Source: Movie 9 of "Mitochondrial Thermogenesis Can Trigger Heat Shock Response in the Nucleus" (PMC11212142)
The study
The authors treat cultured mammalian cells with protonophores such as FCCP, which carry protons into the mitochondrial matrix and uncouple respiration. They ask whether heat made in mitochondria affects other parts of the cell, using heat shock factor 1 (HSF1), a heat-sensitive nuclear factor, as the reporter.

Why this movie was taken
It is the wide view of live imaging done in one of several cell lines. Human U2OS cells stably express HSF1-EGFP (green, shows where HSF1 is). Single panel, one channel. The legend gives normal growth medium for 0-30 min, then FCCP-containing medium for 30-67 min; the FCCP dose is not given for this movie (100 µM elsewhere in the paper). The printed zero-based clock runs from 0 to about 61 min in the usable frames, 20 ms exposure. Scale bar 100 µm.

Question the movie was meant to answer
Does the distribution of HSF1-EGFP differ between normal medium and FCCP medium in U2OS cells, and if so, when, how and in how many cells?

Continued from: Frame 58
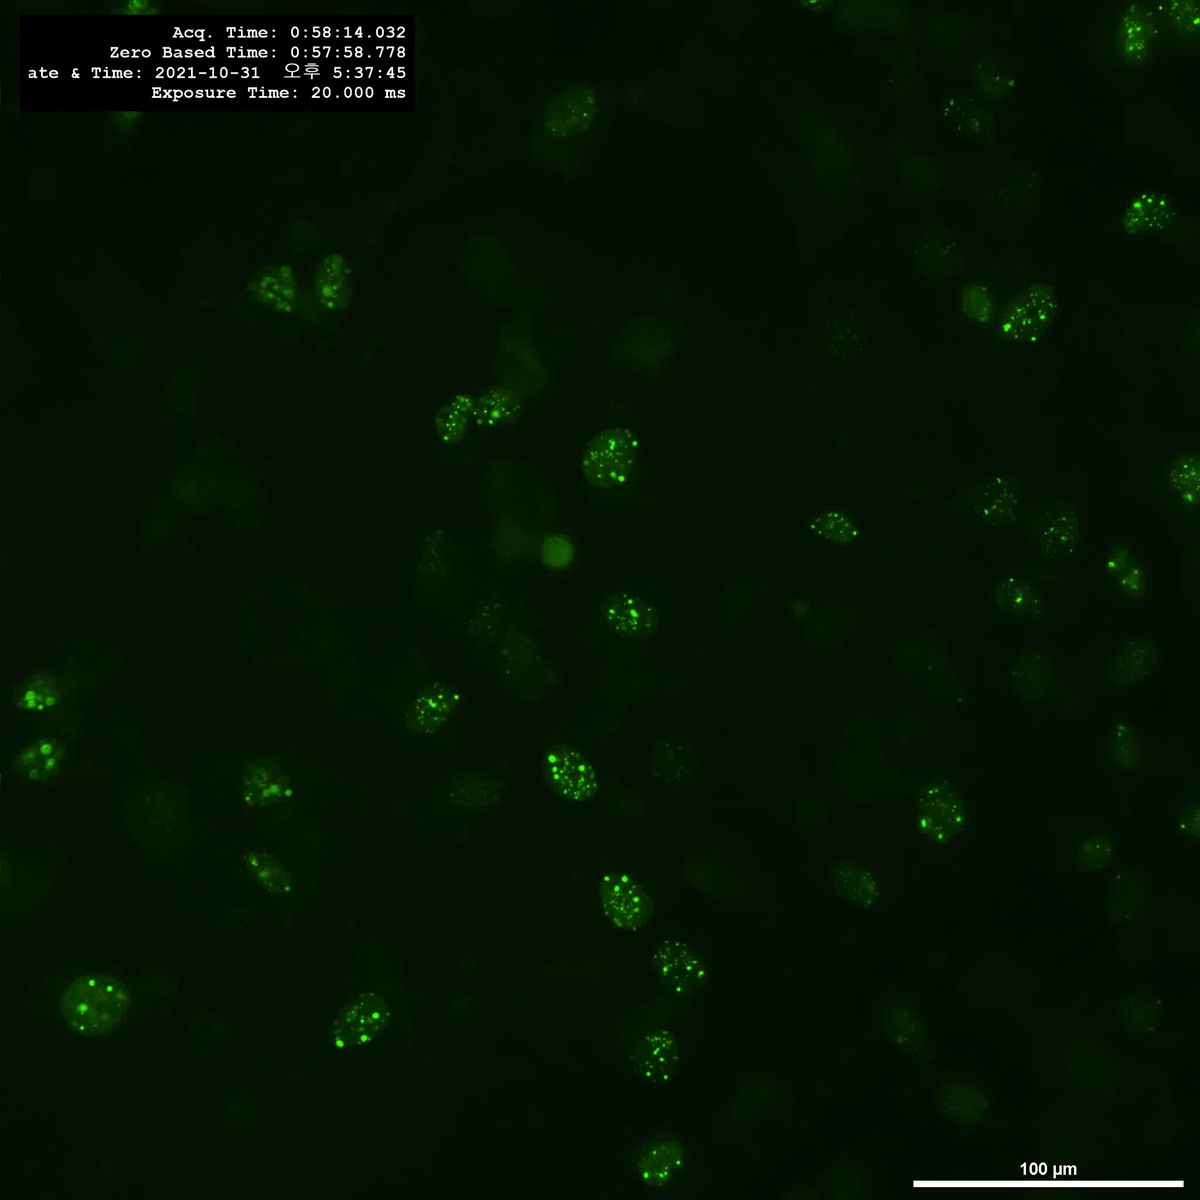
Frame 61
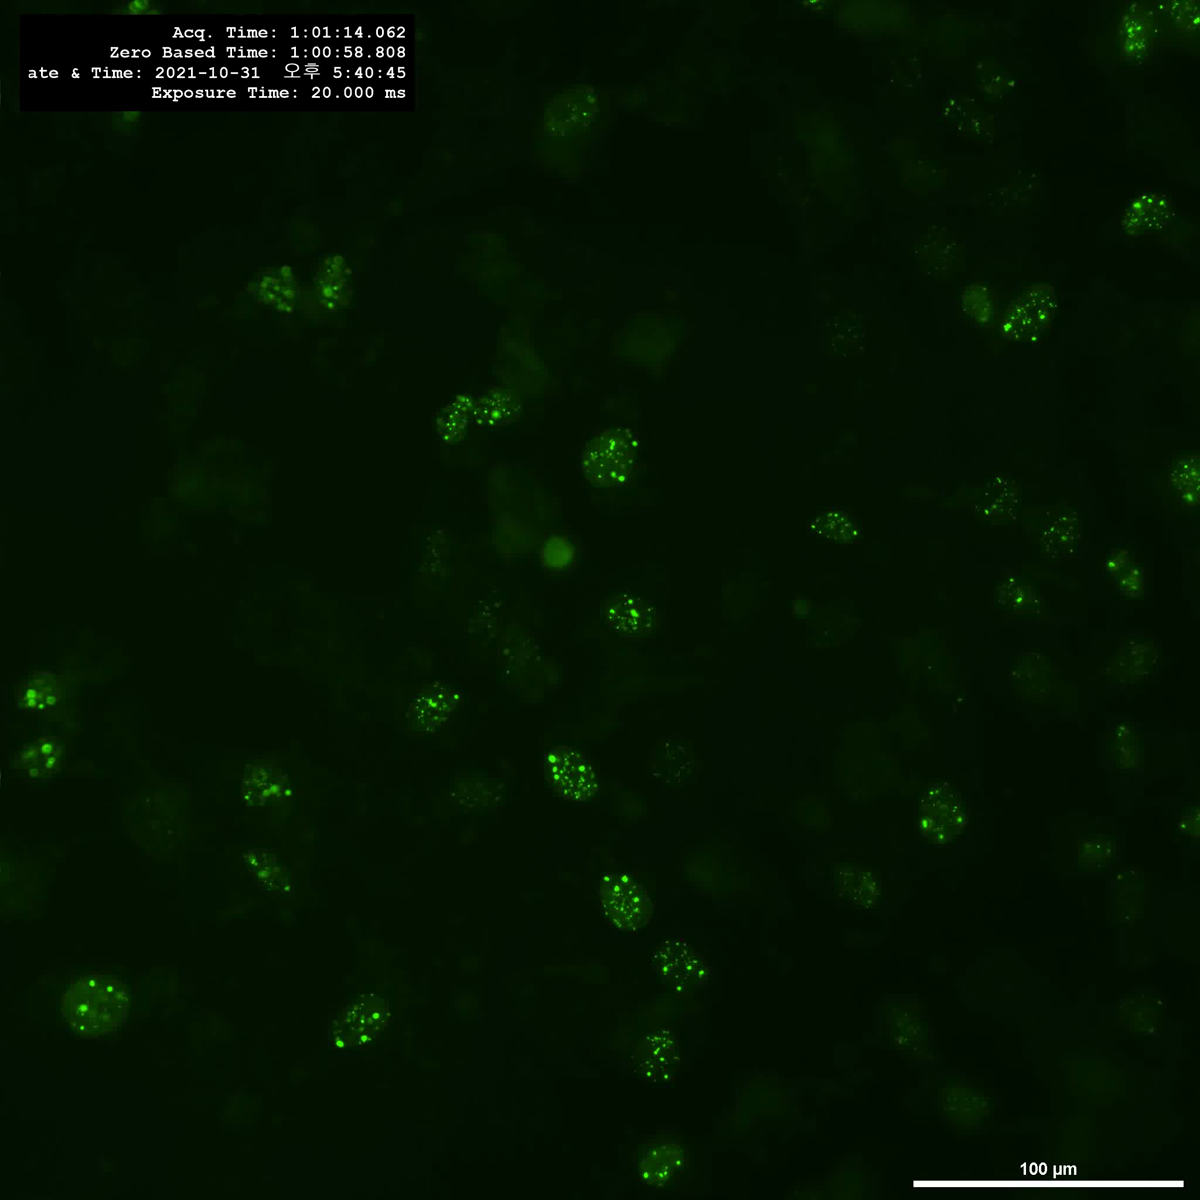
HSF1 remains clustered about 31 minutes after the scheduled switch to FCCP, with no visible recovery. The strong responders, including the large lower-left nucleus with its few bright foci, keep the same arrangements, and in a typical responder foci now hold a little over a third of the nuclear signal. Dim nuclei show clearer fine points, partly because the recording refreshes its picture at this frame. The small nucleus beside the speckled one has a few small foci; only the rounded cell stays smooth. HSF1 stays mainly nuclear, although a faint haze has grown in some cell bodies since FCCP, from leaked HSF1-EGFP or cell autofluorescence.

Across the movie, HSF1 moves from a diffuse nuclear pool, stable in normal medium, into foci. Clustering was first clear at about 34 minutes and spread cell by cell to nearly all bright, resolved nuclei by about 45 minutes; the foci then went on filling, doubling their share of the signal by the end. This fits existing HSF1 being activated and held at nuclear sites, probably on chromatin, while stress persists. The staggered onset probably reflects differing cellular thresholds. Separating mitochondrial heat from ATP loss, acidification or medium exchange would require temperature measurements and matched controls, including a vehicle exchange.

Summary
HSF1 is normally held inactive by chaperones. In other work, proteotoxic stress frees it to trimerise, bind DNA and gather into nuclear foci. In these cells HSF1-EGFP is already nuclear, so the response is regrouping rather than import. From 0 to about 31 minutes HSF1 stayed diffuse in the nucleoplasm and outside the probable nucleoli. Small foci became clear in one bright nucleus at 34 minutes, about four minutes after the scheduled FCCP switch. About nine to twelve nuclei had foci at 36 minutes, fourteen to eighteen at 37, and nearly all bright, resolved nuclei by 45.

Foci kept their positions while the nucleoplasm around them darkened to about two thirds of its starting signal, which suggests that anchored sites, probably on chromatin, drew in diffuse HSF1. Recruitment of bright nuclei was nearly over by 45 minutes, but filling of the foci was not: in a typical responder they held about 4% of the nuclear signal at 37 minutes, 18% at 45, 24% at 48 and 37% at 61. In the last frames, to 67 minutes, this share no longer rises. No cell recovered.

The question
Yes, the distribution differs. HSF1 is diffuse in normal medium (0 and 24 minutes) and clustered in FCCP medium (37, 48 and 61 minutes). Clustering starts at about 34 minutes, spreads with cell-to-cell delays of a few minutes among bright nuclei and longer in dim ones, and involves about 45 of the 46 nuclei that could be followed by 61 minutes. The one clear exception is the rounded, formerly blebbing cell. HSF1 stays mainly nuclear; a faint cytoplasmic haze grows after FCCP, but it could be autofluorescence.

The movie answers this clearly for pattern and timing, and fairly well for cell number, although dim nuclei are hard to time. It does not show that FCCP acts through mitochondrial heat: there is no thermometer or vehicle exchange, and ATP loss or acidification could contribute. FCCP acidifies frog heart cells by driving ATP hydrolysis (PMC5578678). In the study's companion wide view of U2OS cells, foci fade after FCCP is replaced by normal medium, so a medium exchange alone is an unlikely cause of lasting foci.

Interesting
1. Nuclear HSF1-EGFP signal was steady to within about 1% for 30 minutes, then fell by about 20% in a typical nucleus by 61 minutes. The loss was about a third in strong responders but small in the large lower-left nucleus with few bright foci and absent in the rounded cell. Uniform bleaching would not do this. Bright foci may be under-recorded, or active HSF1 may be lost or exported, or acid may dim EGFP. The change is clear, its cause is not; test with unsaturated, unprocessed images and a pH-insensitive tag. Nuclear movement gives no clear sign of a motor failure: neighbours shifted about 1 µm relative to each other per 12 minutes both before and just after FCCP, slowing only near the end.

2. The small nucleus beside a speckled one looked like a non-responder but was late: it first appeared as a compact bright body, opened into an ordinary nucleus before FCCP, and showed a few small foci only from 49 minutes, over ten minutes after its neighbour. Recently rounded or dividing cells may assemble foci more slowly, and the formerly blebbing cell never did. Low confidence, from two cells; test with viability and cell-cycle markers.

3. Cells differ in how HSF1 is packaged: the large lower-left nucleus has a few large foci, others many fine ones. Large foci might be satellite III stress bodies and fine ones other chromatin sites. The two nuclei at the left edge also seem to have large foci, but some are disc- or ring-like, as out-of-focus points would be, so their size is doubtful. The difference is moderately sure, its meaning a guess; test with satellite III FISH, three-dimensional imaging and photobleaching of both classes.

